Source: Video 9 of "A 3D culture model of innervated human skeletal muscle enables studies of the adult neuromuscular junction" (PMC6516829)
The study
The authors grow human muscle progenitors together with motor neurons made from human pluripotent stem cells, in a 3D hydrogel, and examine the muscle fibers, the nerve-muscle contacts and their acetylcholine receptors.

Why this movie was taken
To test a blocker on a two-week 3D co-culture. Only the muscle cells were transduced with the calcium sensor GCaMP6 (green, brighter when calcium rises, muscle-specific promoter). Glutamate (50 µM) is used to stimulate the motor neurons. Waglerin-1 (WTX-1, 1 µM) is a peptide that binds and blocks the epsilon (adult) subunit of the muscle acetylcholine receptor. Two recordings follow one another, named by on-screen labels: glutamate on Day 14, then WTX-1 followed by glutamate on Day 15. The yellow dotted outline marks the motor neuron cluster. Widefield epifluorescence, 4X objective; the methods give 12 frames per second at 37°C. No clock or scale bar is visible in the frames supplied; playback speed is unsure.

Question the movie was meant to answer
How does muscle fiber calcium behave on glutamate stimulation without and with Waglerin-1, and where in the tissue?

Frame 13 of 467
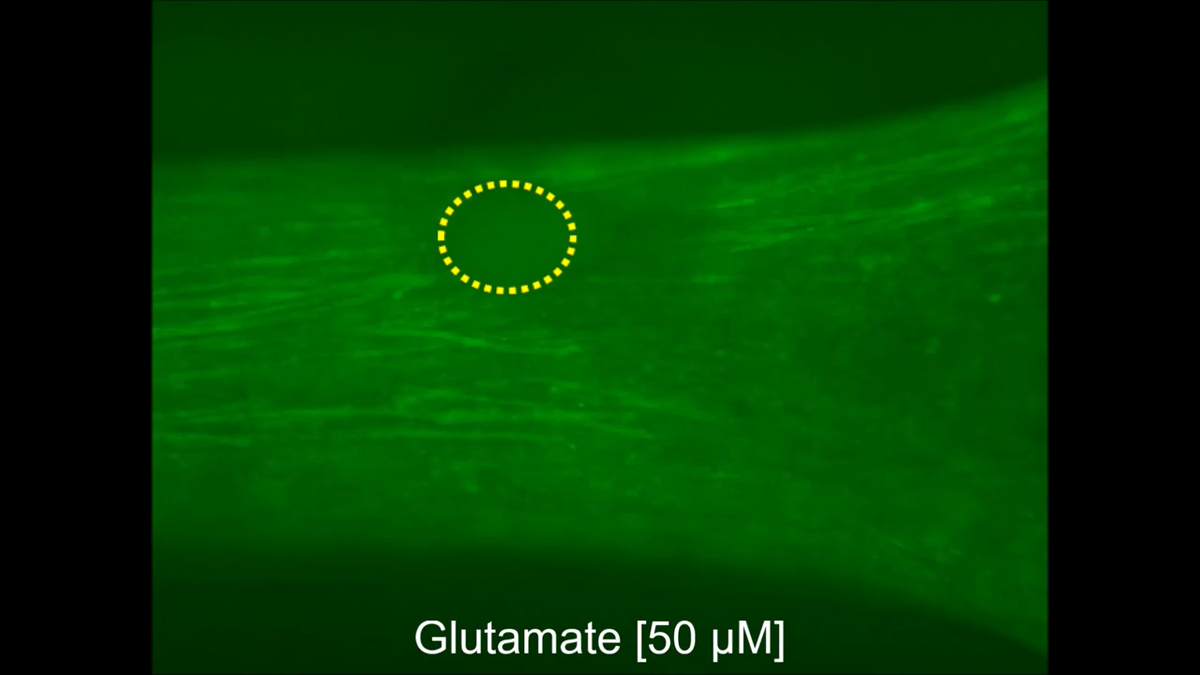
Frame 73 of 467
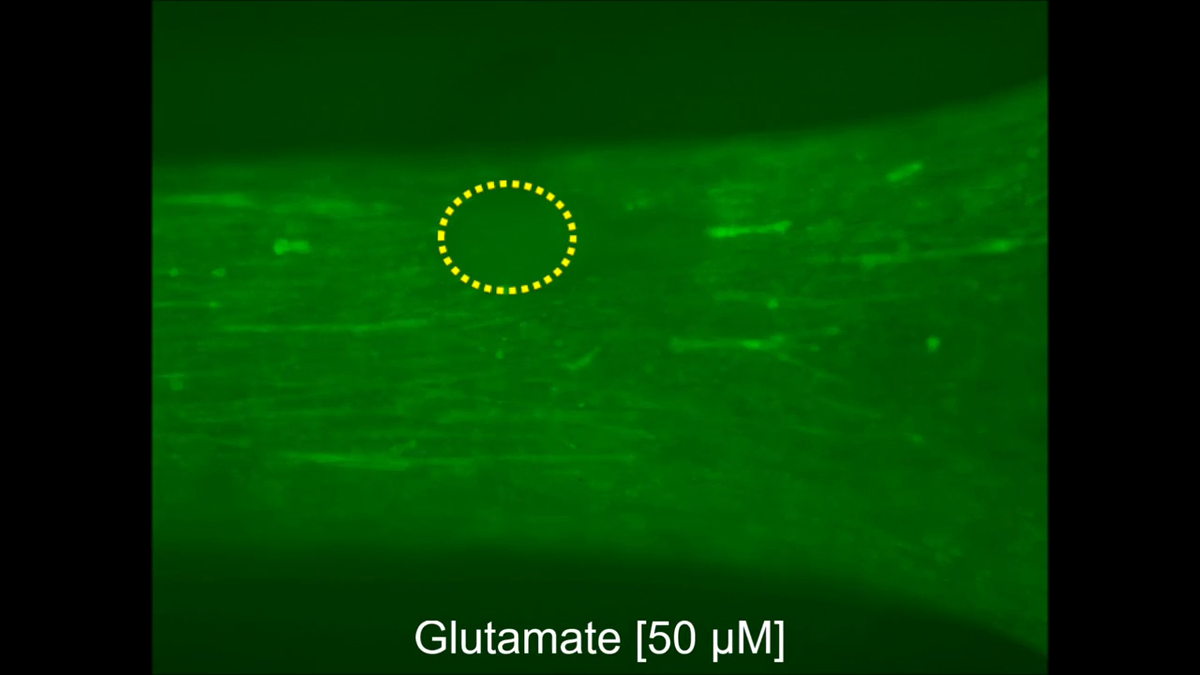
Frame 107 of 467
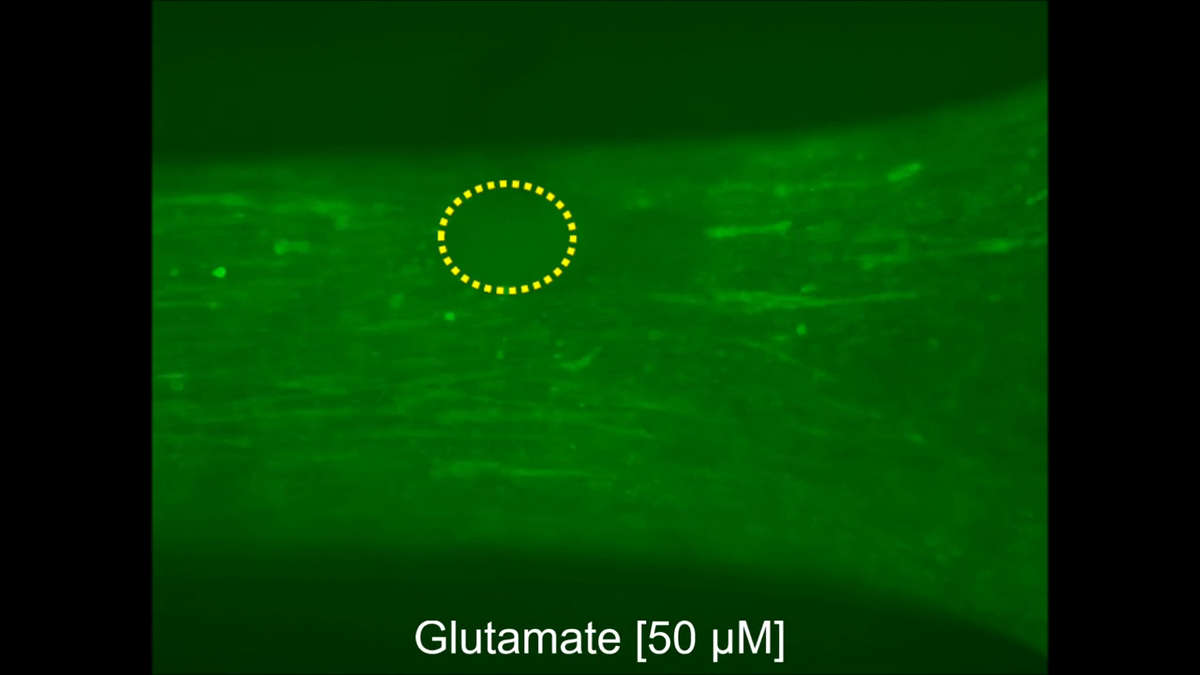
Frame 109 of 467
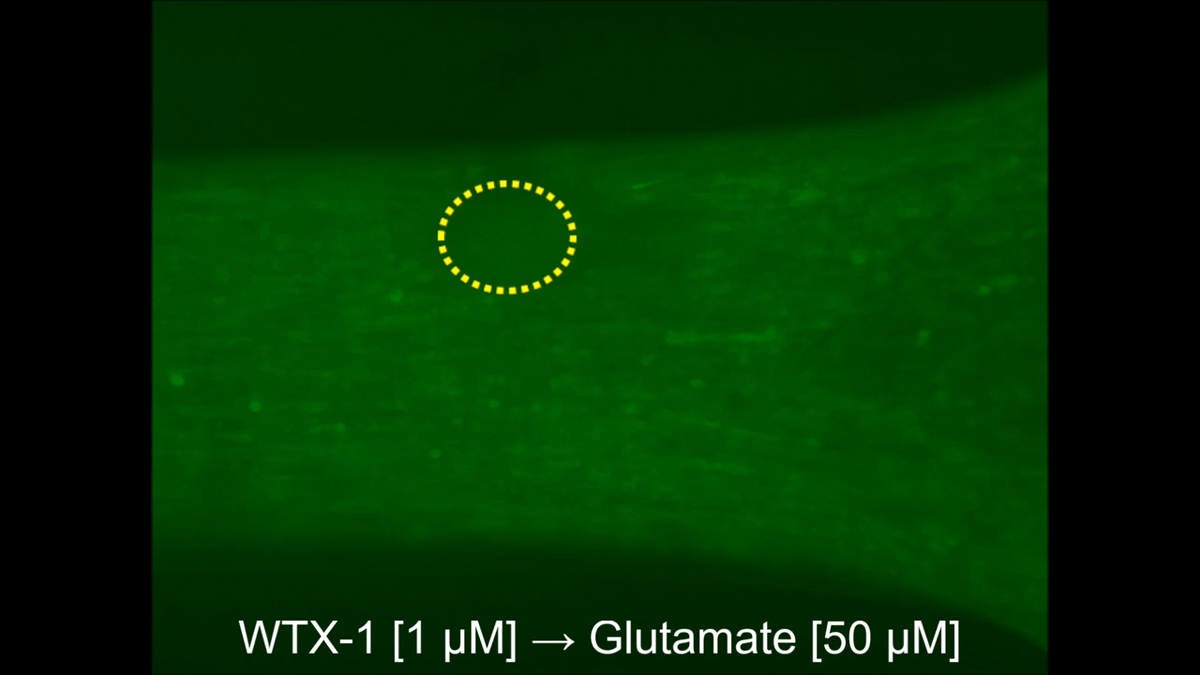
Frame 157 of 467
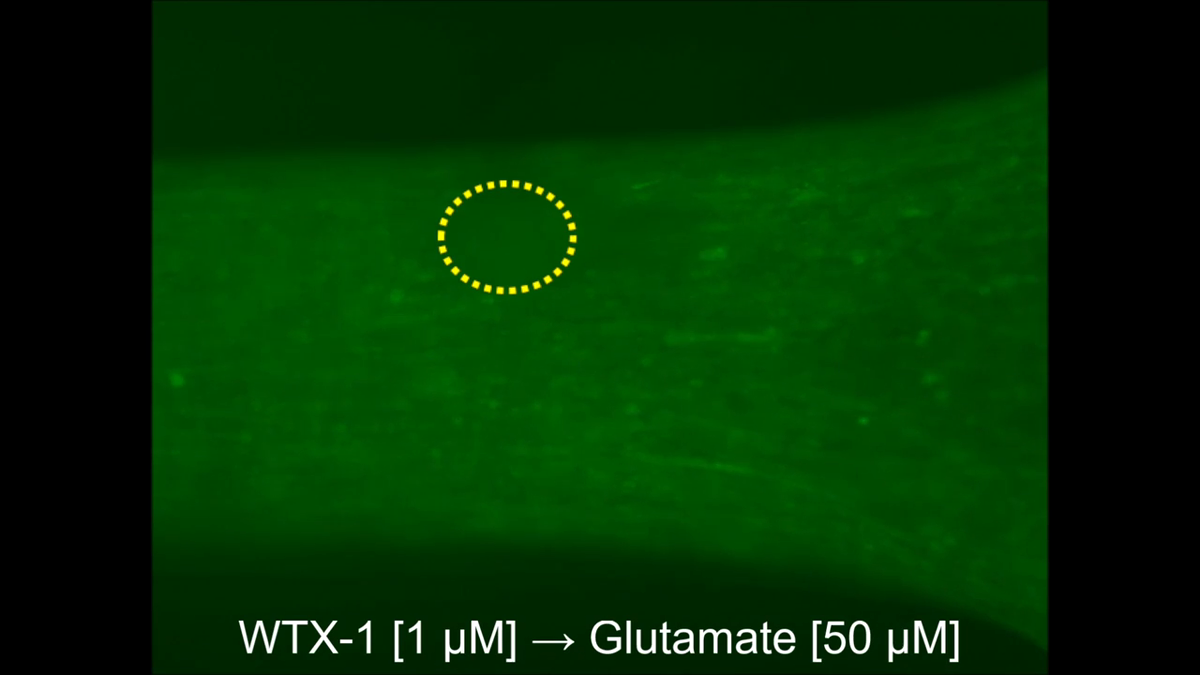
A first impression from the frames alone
Long edge fibers respond early and then fall silent, while neighboring short cells keep cycling, on both days. Seen: on Day 14 the slanting and edge fibers light at 13, fade over the next tens of frames and are not bright in the later Day 14 frames, while short and wavy cells keep firing. On Day 15 the edge bundle lights at 164, about 5 frames after the presumed addition, fires about three times, is mostly recovered by 242 and stays silent to the end, while others fire faster. Inference: this looks like two functional classes, phasic long fibers driven by nerve and tonic self-repeating cells. The Day 15 bundle has the fast delay and the self-termination of the Day 14 class, so it may be a nerve-driven unit that escaped the block, for example through gamma receptors. Receptor desensitization or depolarization block of its motor neuron could end it; both are established mechanisms, neither is shown here.

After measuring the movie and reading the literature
One fiber bundle stops while neighbors keep pulsing
In one human nerve-muscle culture, a pair of long muscle fibers lit up soon after stimulation and then went quiet while nearby cells kept pulsing, but counts do not show two separate fiber types and, in another culture, plain salt solution also set off brief early flashes.

What is missing comes first: no Waglerin-plus-vehicle recording, full receptor block, staining or nerve recording exists for this bundle. Its cause cannot be tested here.

The core event is real, for one bundle in one tissue. On Day 15 it is quiet, rises between frames 162 and 164, shows about three summating peaks and returns to baseline by about 252, with only small bumps later. Adjacent short cells A and B cycle with near-constant amplitude to the end, so bleaching or focus loss does not explain it; other cyclers weaken but continue. On Day 14 many slanting, edge and left-side fibers rise within frames 10-19 and decay, while short and wavy cells start later and repeat. The Day 15 path also brightens at Day 14 frame 13, but neighbors crowd it, so identity is open.

Two classes are not shown. Of fragments over 60 px, 12 of 25 are phasic on Day 14 and 5 of 13 on Day 15, where 8 of 13 cycle. Early fragments are more often phasic on Day 14 (41 of 76 against 9 of 100), but not on Day 15 (11 of 37 against 28 of 101). Onset-persistence correlation (0.67, 0.37) is partly built in. Some results favor the reader: a first segmentation found a weak length trend, Day 14 phasic fragments lie nearer the edge, and Day 15 persistence is two-humped with few intermediates, 13 of 138. Day 14 is too short to show lasting silence, and the days run at different image rates.

Other movies do not repeat the split: Video 6 is a continuum and Video 12 mostly cycles, long fragments included (40 of 47). In Video 6, HBSS alone made 44 of 72 fragments that had been quiet fire briefly. Glutamate recruited about nine times more pixels, sooner, and muscle alone barely responds, so the bulk glutamate response is not vehicle. For two strands under Waglerin, a vehicle response is not excluded. ACh lights tissue edges first, an ordinary possible reason for edge priority.

The paper already reports Waglerin-refractory fibers, explains them by incomplete receptor switching and subtracts spontaneous fibers; Figure 4 shows areas and amplitudes, not time courses. A transient stimulus-evoked increase over spontaneous oscillation is published for another human co-culture, and spontaneous repetitive firing for human myotubes.

Conclusion: a real brief response of one bundle beside cycling cells; no demonstrated classes, and gamma receptors, desensitization and depolarization block remain untested. Next: vehicle, Waglerin plus vehicle, Waglerin plus glutamate, then curare, on one tissue with per-fiber traces.

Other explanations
Drive to the Day 15 bundle (inferred odds): 1) vehicle, flow or mechanical response, about 30%: HBSS control in another tissue shows it can happen; HBSS was slower and sparser than glutamate. 2) Nerve-driven fibers with gamma receptors, about 30%: the paper reports refractory fibers and argues this; nothing measured on this bundle. 3) Nerve-driven with incomplete epsilon block, about 25%: not excluded. 4) Spontaneous burst coinciding with addition, about 15%: the bundle was quiet for the 50 frames before. Ending: receptor desensitization, depolarization block, mixing of the drug and natural burst end all fit; none tested. Edge access: ACh lights edges first in Videos 6 and 12, so edge priority needs no special class, though that is ACh, not glutamate. Bleaching, focus or splice: rejected for the bundle by neighbors A and B.

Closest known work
Nearest: PMC6516829, the source (opened, passages): Waglerin-refractory and spontaneously active fibers in this preparation, with the same receptor-switch reason. PMC8647380 (opened, passages): 2D human motor neuron-muscle co-culture; muscle calcium oscillates spontaneously because the motor neurons are active, and light stimulation raises its frequency for about a minute, then it recovers; no Waglerin, no fiber classes in passages read. PMC4672046 (opened, passages): human myotubes fire spontaneously and repetitively, with variable maturity; NMDA evokes action potentials in co-culture. Left as new: only the time course of one bundle under Waglerin beside cycling cells. PMC5760720, PMC5095645, PMC8175425: abstracts only, leads.

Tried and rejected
Length as class marker: not supported in a check, weak trend the reader's way in a check. Early onset as class marker: holds on Day 14 (41 of 76 against 9 of 100), fails on Day 15 (11 of 37 against 28 of 101), and is partly built into the measure; within Day 14 the very earliest bin is 3 of 23 phasic, against 38 of 53 in the next. Clean split: intermediates 28 of 176 and 13 of 138; late one- or two-event fibers (r 900,250; mid edge). Length-persistence in Video 12 is positive (0.22), opposite to the claim; onset-persistence is absent in HBSS (0.11, p=0.34). Mean frame brightness rejected, as it rises outside the tissue too. Videos 6 glutamate and 12 hit the 300-fragment cap, so counts favor the brightest; some fragments include outline or addition artefacts; fragments are not independent, so p values are descriptive.

